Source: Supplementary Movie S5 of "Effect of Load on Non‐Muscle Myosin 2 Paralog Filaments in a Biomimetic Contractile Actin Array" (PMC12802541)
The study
The authors rebuild an ordered actin array from purified proteins, without cells. Formin bound to parallel micropatterned lines, 100 µm apart, grows actin filaments whose barbed ends stay anchored at the lines, giving overlapping filaments of opposite polarity in between. Phosphorylated bipolar filaments of non-muscle myosin 2 (NM2A or NM2B) are then added, to study how they behave under load.

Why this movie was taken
Here the actin array also contains α-actinin, a protein that crosslinks actin filaments. Left panel: NM2A; right panel: NM2B. Actin is purple/magenta and myosin is cyan; myosin filaments, or stacks of several, appear as spots. Imaging in this assay is by TIRF microscopy at 30 °C. The actin runs roughly vertically, so the patterned lines should lie horizontally, near the top and bottom. The printed clock runs from 00:00 to 35:30, read as minutes:seconds (the unit is not stated). Scale bar 20 µm.

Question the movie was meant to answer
How do NM2A and NM2B filaments and the actin array behave over time when the actin is crosslinked by α-actinin?

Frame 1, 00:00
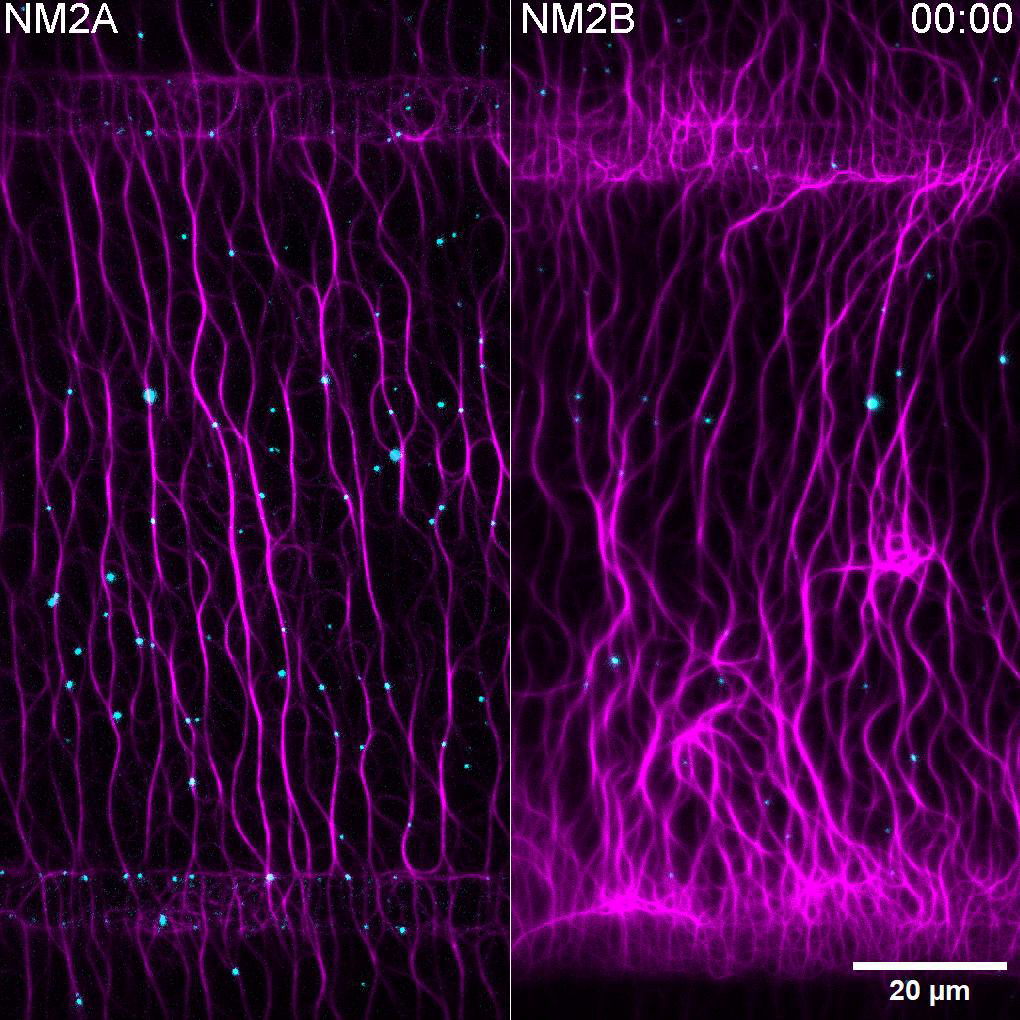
This is contraction rebuilt from purified parts. Formin on the patterned lines holds actin barbed ends while the filaments elongate, so filaments from facing lines interdigitate with opposite polarity. NM2 heads walk toward barbed ends. A bipolar filament gripping antiparallel actin therefore pulls toward both anchors at once, and because these resist, sliding should give way to tension. α-Actinin ties neighbouring filaments into bundles, which could spread that load or impede sliding. From other work, NM2A is the faster motor, while NM2B heads stay bound for more of their cycle, so the test is how each paralog moves, stalls or reorganises crosslinked actin.

At the start of the clock, bundles already span the gap in both arrays, alongside fainter, thinner strands, as expected with α-actinin. Many bundles are wavy, so much of the actin is probably slack and bears little tension. NM2A sits as scattered spots, many on bundles and some along the lines; the larger spots are probably stacks or aggregates. NM2B spots are sparser and mostly dim. Its actin is denser and less orderly, with bundles converging on knots in the gap and near the lines. A single frame cannot show whether motors, crosslinking or assembly made these knots, and the two arrays do not start matched.

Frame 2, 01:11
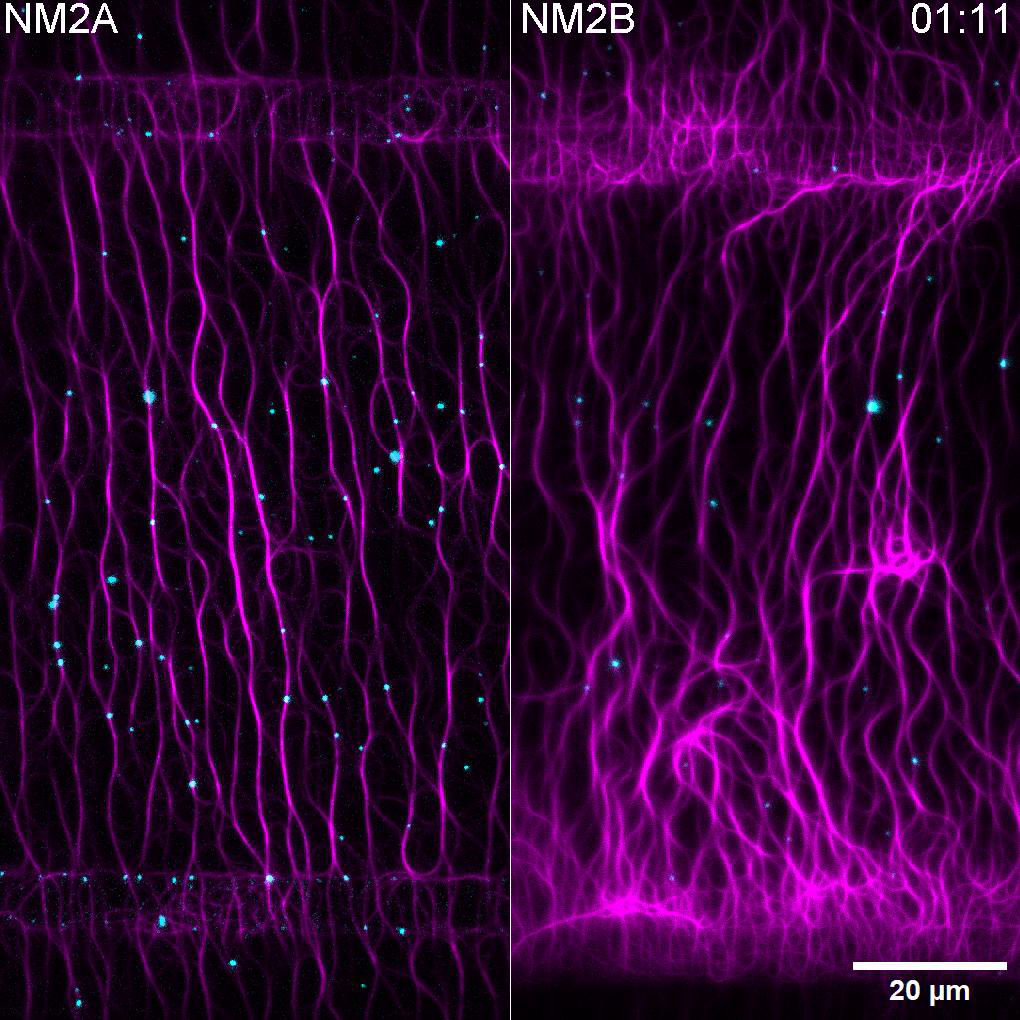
Both arrays hold their architecture over this minute, so any force the motors make is not visibly shortening or straightening them. Thick bundles keep their bends, and the NM2B knots neither tighten nor travel. α-Actinin probably helps by resisting filament sliding, but too few engaged motors would look similar.

The paralogs differ in the motors themselves. About four in ten of the clearer NM2A spots in the gap vanish or turn up elsewhere, mostly along bundles, while the largest and many along the lower patterned line stay put. One bright spot beside a thick bundle reappears about 3 µm nearer the lower line at similar brightness. Over a gap this long, walking still cannot be separated from unbinding and rebinding. A few thin NM2A strands also change course, so the weakly bundled actin remains mobile.

Nearly all NM2B spots keep their places in the network, shifting only with the whole field, and a couple of new ones appear. Single NM2B filaments walk at about 43 nm/s on surface-bound actin in other work (PMC5829915), or about 3 µm in this time, so these are probably stalled, although surface-stuck aggregates would also sit still. The stable knots therefore look like structures formed before the clock began.

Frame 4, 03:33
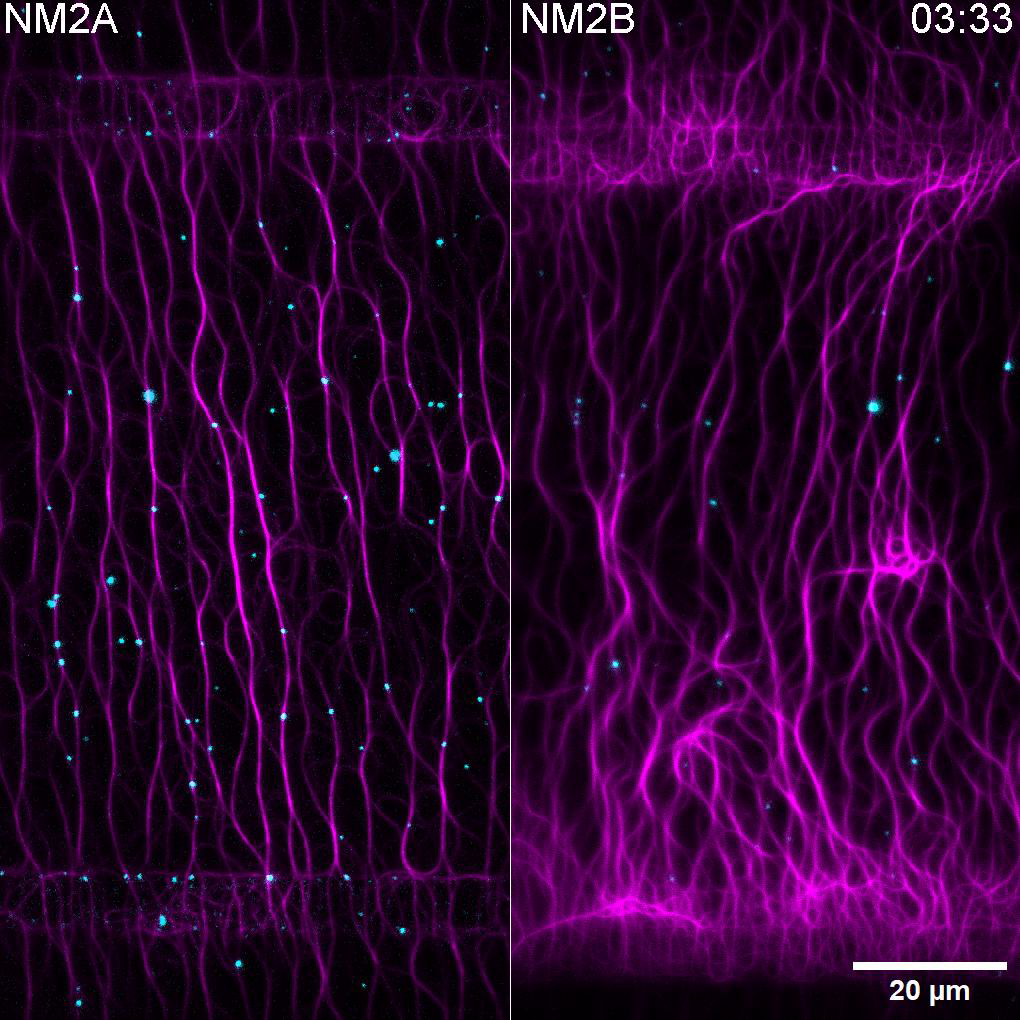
NM2A stays dynamic on an array that still does not contract, so any motor activity here is not visibly shortening the crosslinked bundles. Many smaller spots again change position. Near the upper line, one spot creeps about 1 µm along its bundle toward that line over both steps. In the lower half, another holds and then reappears about 2 µm nearer its line on the same bundle. This fits slow or intermittent walking toward anchored barbed ends, though spot exchange could explain the second. A bright spot appearing on an upper-left bundle could be a stack arriving or filaments gathering. The largest NM2A spots and many at the lower line remain fixed.

Most NM2B spots keep their network positions, and the knots persist, with only slight rearrangement of the mid-gap loop. This supports long-lived attachment, but cannot tell loaded motors from inactive or stuck ones. Persistent bends suggest α-actinin preserves bundle shape, though sparse motors may simply produce too little force.

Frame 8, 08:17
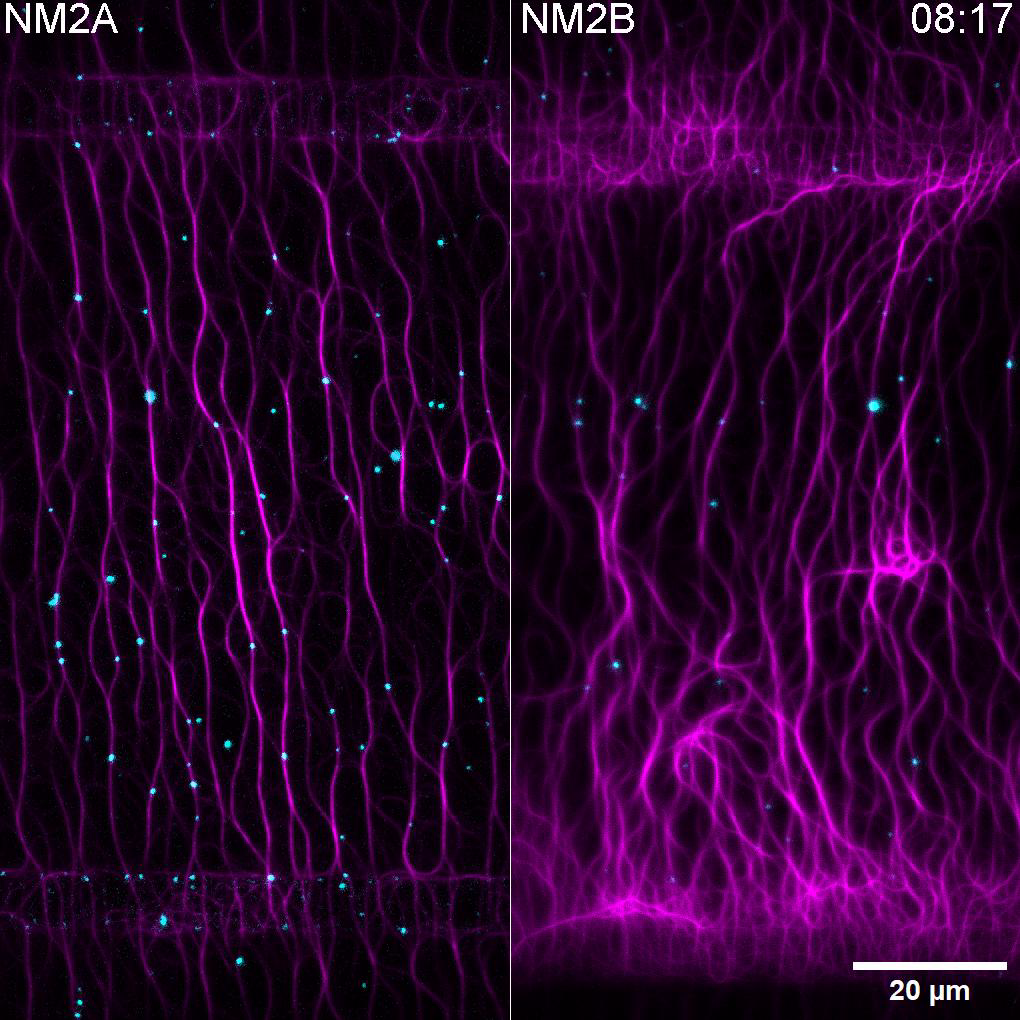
NM2A motors are still moving on crosslinked actin, but their pull does not build into contraction. On a thick bundle in the lower half, the spot that had reappeared nearer its patterned line now steps about 5 µm farther toward it over successive frames, at roughly constant brightness, then pauses. That strengthens the case for intermittent walking toward anchored barbed ends, at about 25 nm/s. In other work NM2A filaments on single surface-bound actin in methylcellulose average about 130 nm/s (PMC5829915), so crosslinks or opposing pulls probably slow it here.

A small spot in the upper half works about 3 µm toward its own line. Another there apparently shifts about 5 µm away from its nearer line and then stays, which mixed polarity would permit, though exchange is possible. A bright stack also appears in the lower half between one frame and the next and stays, so it probably landed already assembled. Thick bundles keep their bends; only thin strands shift slightly, notably beside a loop in the middle of the gap.

Most NM2B stays put. One brighter spot appears late at a bundle where a dim one sat, so a stack probably landed or grew, yet the bundle does not straighten. The knots do not tighten, suggesting that α-actinin bears or blocks the load, or that motors are too few.

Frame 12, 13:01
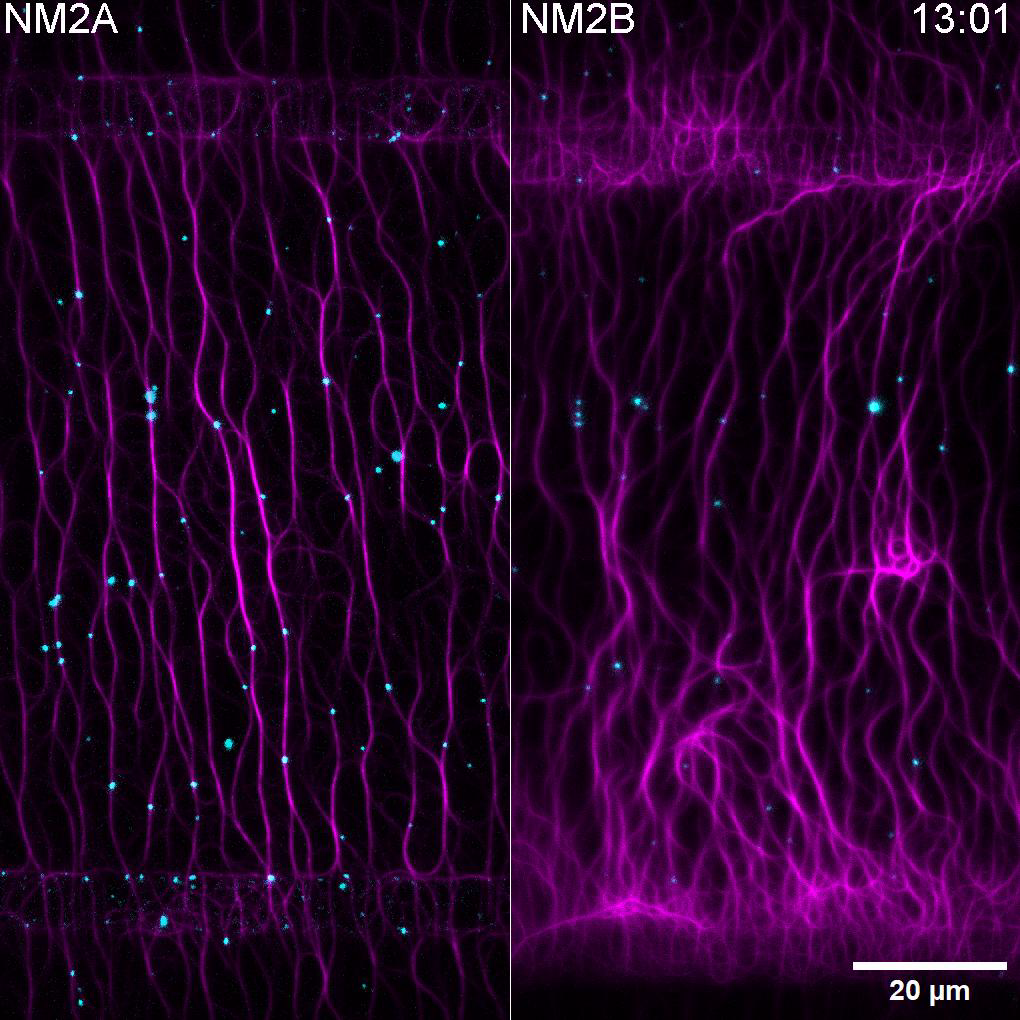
NM2A keeps travelling along crosslinked actin, and motor stacks are growing by joining one another, but neither changes the array's overall shape. In the lower half, one spot that had been still until now starts to move and advances in successive frames, about 7 to 8 µm in total away from its nearer line. Its progressive path argues against simple exchange and implies roughly 25 nm/s. This strengthens the earlier hint that filaments of opposite polarity interdigitate, since the motor is probably following actin anchored at the far line. Another spot shifts 3 to 4 µm toward the lower line, then stays.

A new, bright NM2A stack settles about 2.5 µm from the largest stack on an upper-left bundle. On a neighbouring thick bundle, a second spot arrives within 2 µm of a stationary one; by the next frame only one remains, nearly as bright as both together. A pair on the right side of the upper half does the same. The filaments have probably merged into one stack, as reported for NM2 on single actin filaments (PMC5829915). Thick bundles nonetheless keep their bends.

NM2B gains a few dim spots, including one in a short row beside an existing pair, but most stay put and the knots are unchanged. Persistent attachment is therefore not producing visible contraction, whether because α-actinin resists sliding or because too few motors are engaged.

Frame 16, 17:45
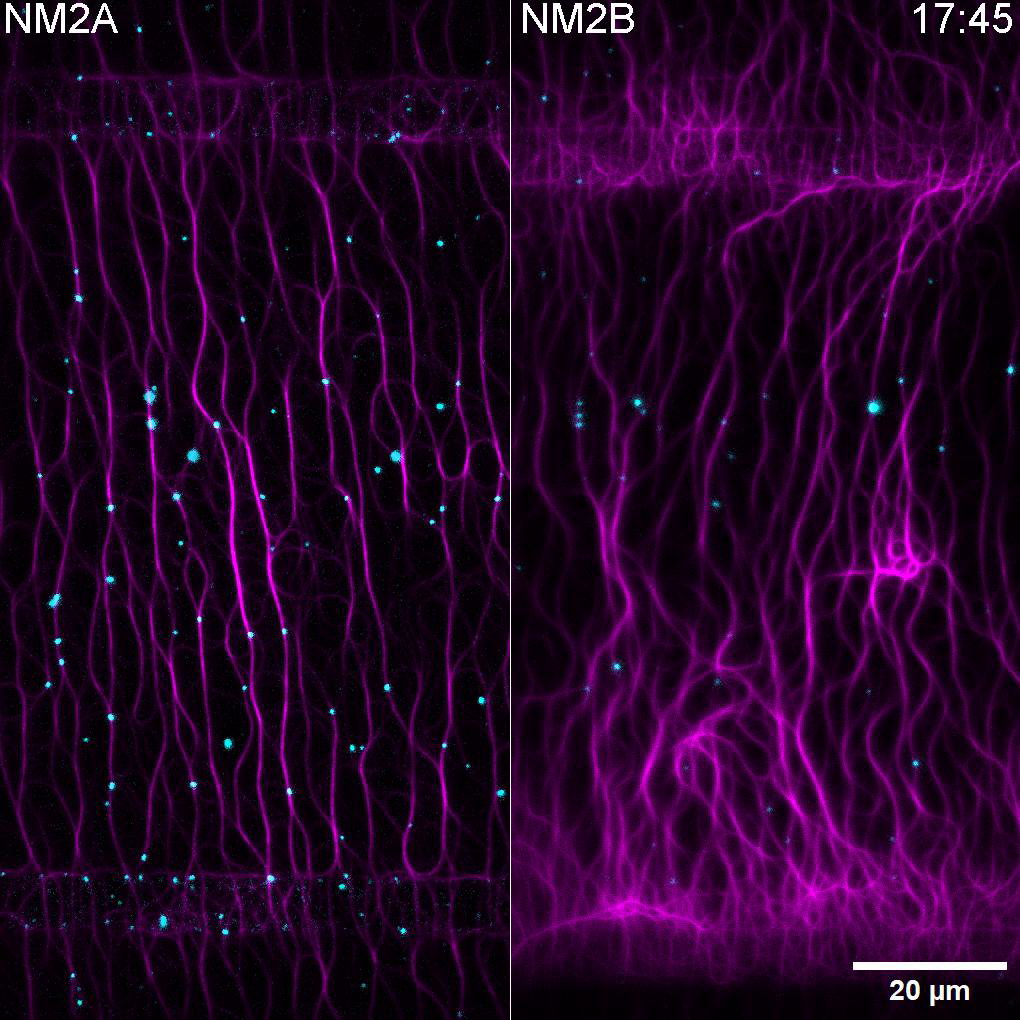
The NM2A spot that set off in the last interval keeps walking, which makes this the clearest run so far. It travels about 10 µm more to mid-gap, advancing in every frame at constant brightness while a neighbour on the bundle stays still. Since it left its resting place it has covered about 18 µm. It slows from about 3 to 1.5 µm per frame as it passes from a thin strand onto a thicker bundle. Junctions between actin filaments are known to trap NM2A in simpler assays (PMC5829915), and near mid-gap its heads should also reach more actin of both polarities, so a junction, opposing pulls or denser crosslinks could brake it.

On a thick bundle nearer the lower line, the spot that had paused there restarts and shifts about 4 µm toward that line. On a strand to its left, another walks about 6.5 µm the same way and nearly reaches the line, as barbed-end-directed motion predicts.

A large NM2A stack appears abruptly in the upper part of the gap, then shifts about 3 µm. Its sudden arrival suggests it landed preassembled rather than growing in place. It sits between the thick bundles, perhaps on a faint strand, and bends neither neighbour.

NM2B gains a couple of dim spots, but its brighter spots and knots hold. Neither array contracts; only thin NM2A strands remodel, including one whose faint curve against a neighbouring bundle sharpens into a U.

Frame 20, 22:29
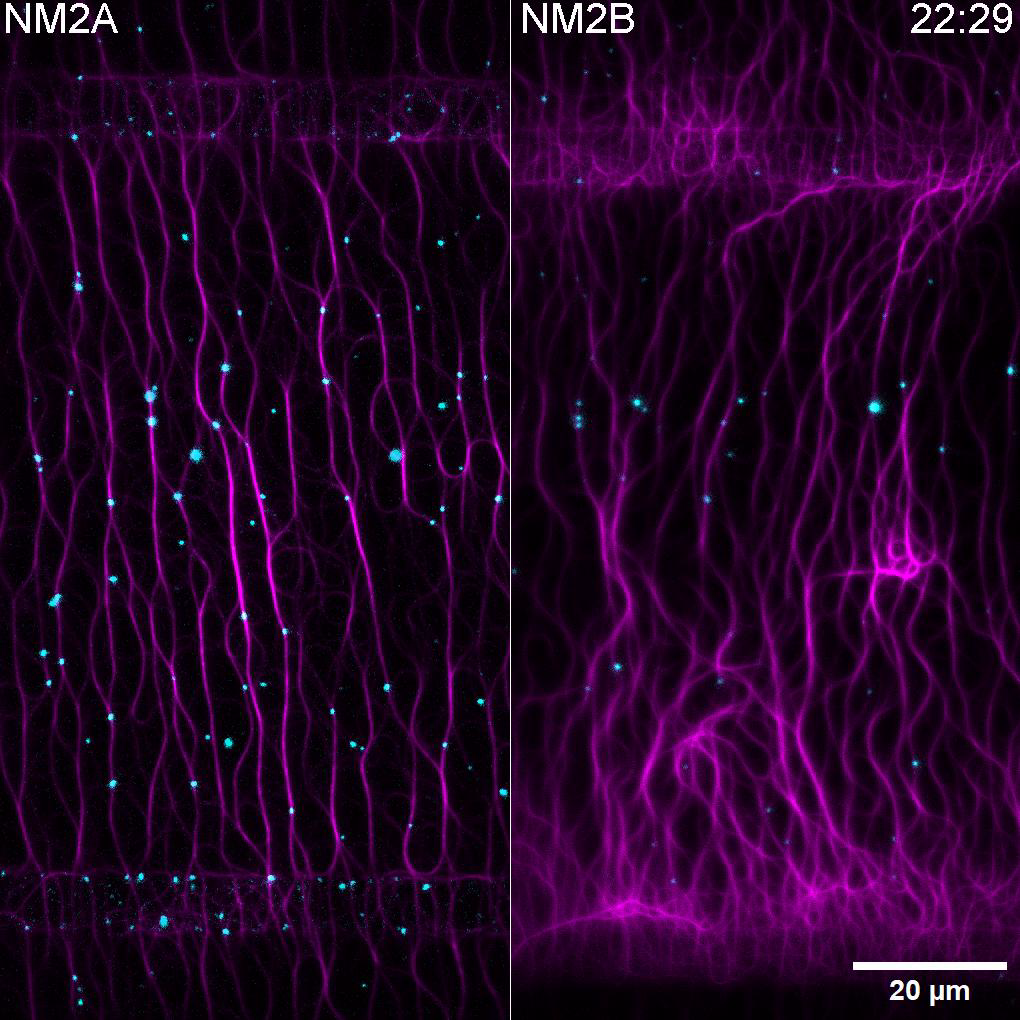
NM2A keeps walking on crosslinked actin, and one motor now reaches its patterned line. The spot that was nearing the lower line arrives about where a small motor sits there; a frame later a single spot of their summed brightness remains. Arrival at the barbed ends thus probably ends in a merged, parked stack.

A spot appearing on the leftmost strand runs about 10 µm away from the upper line, covering about 4 µm in each of two steps. It then slows and ends just over 1 µm short of a smaller spot that has barely moved. Blocking by that motor is plausible, though opposing pulls near mid-gap could also brake it. The spot below the largest stack moves about 1.5 µm closer, then back, suggesting that motors can reverse where filament polarities mix.

To the right of centre, two neighbouring NM2A strands merge into one brighter bundle, and their junction climbs until it reaches a spot that stays put. α-Actinin probably zips them together once they touch, though a crowding agent in the buffer could do the same, so bundling here does not require an advancing motor. The bundle gains actin without the array shortening.

One NM2B spot shifts about 1 µm onto a bundle and another new spot appears nearby; the others and the knots hold, still consistent with stalled or stuck motors.

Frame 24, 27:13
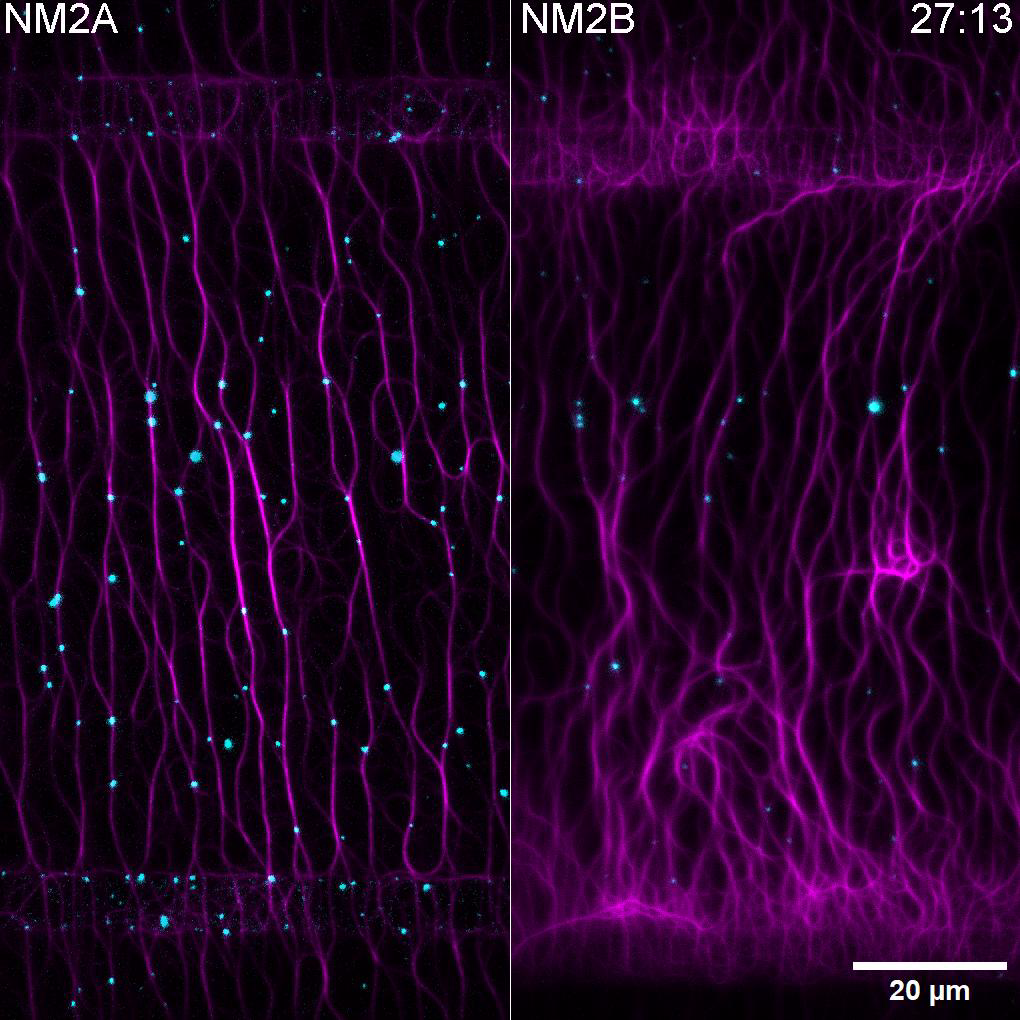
NM2A motors that meet now tend to fuse, while the crosslinked array still does not contract. The walker on the leftmost strand advances another 2 µm or so, past the place where its small neighbour sat, and becomes about as bright as the two together. It probably took the neighbour in and then stalled, so a second motor on the strand did not bar its way outright. A faint spot behind it in the last frame is probably a new arrival. Elsewhere two more close pairs become single, brighter spots early in the interval, probably by merging.

In the lower half, two spots a couple of micrometres apart move about 2 µm in opposite directions on what look like neighbouring strands, direct support for mixed polarity. Another, on the right and quiet for most of the interval, moves nearly 4 µm away from the lower line, mostly in the later steps, so long pauses can end.

A bright stack lands beside the central bundles, and a similar one then appears about 6 µm away where a strand meets a thick bundle, and stays. If it is the same stack, it may be held by denser actin or pulls from both polarities. That bundle keeps its bends.

NM2B spots and knots are essentially unchanged.

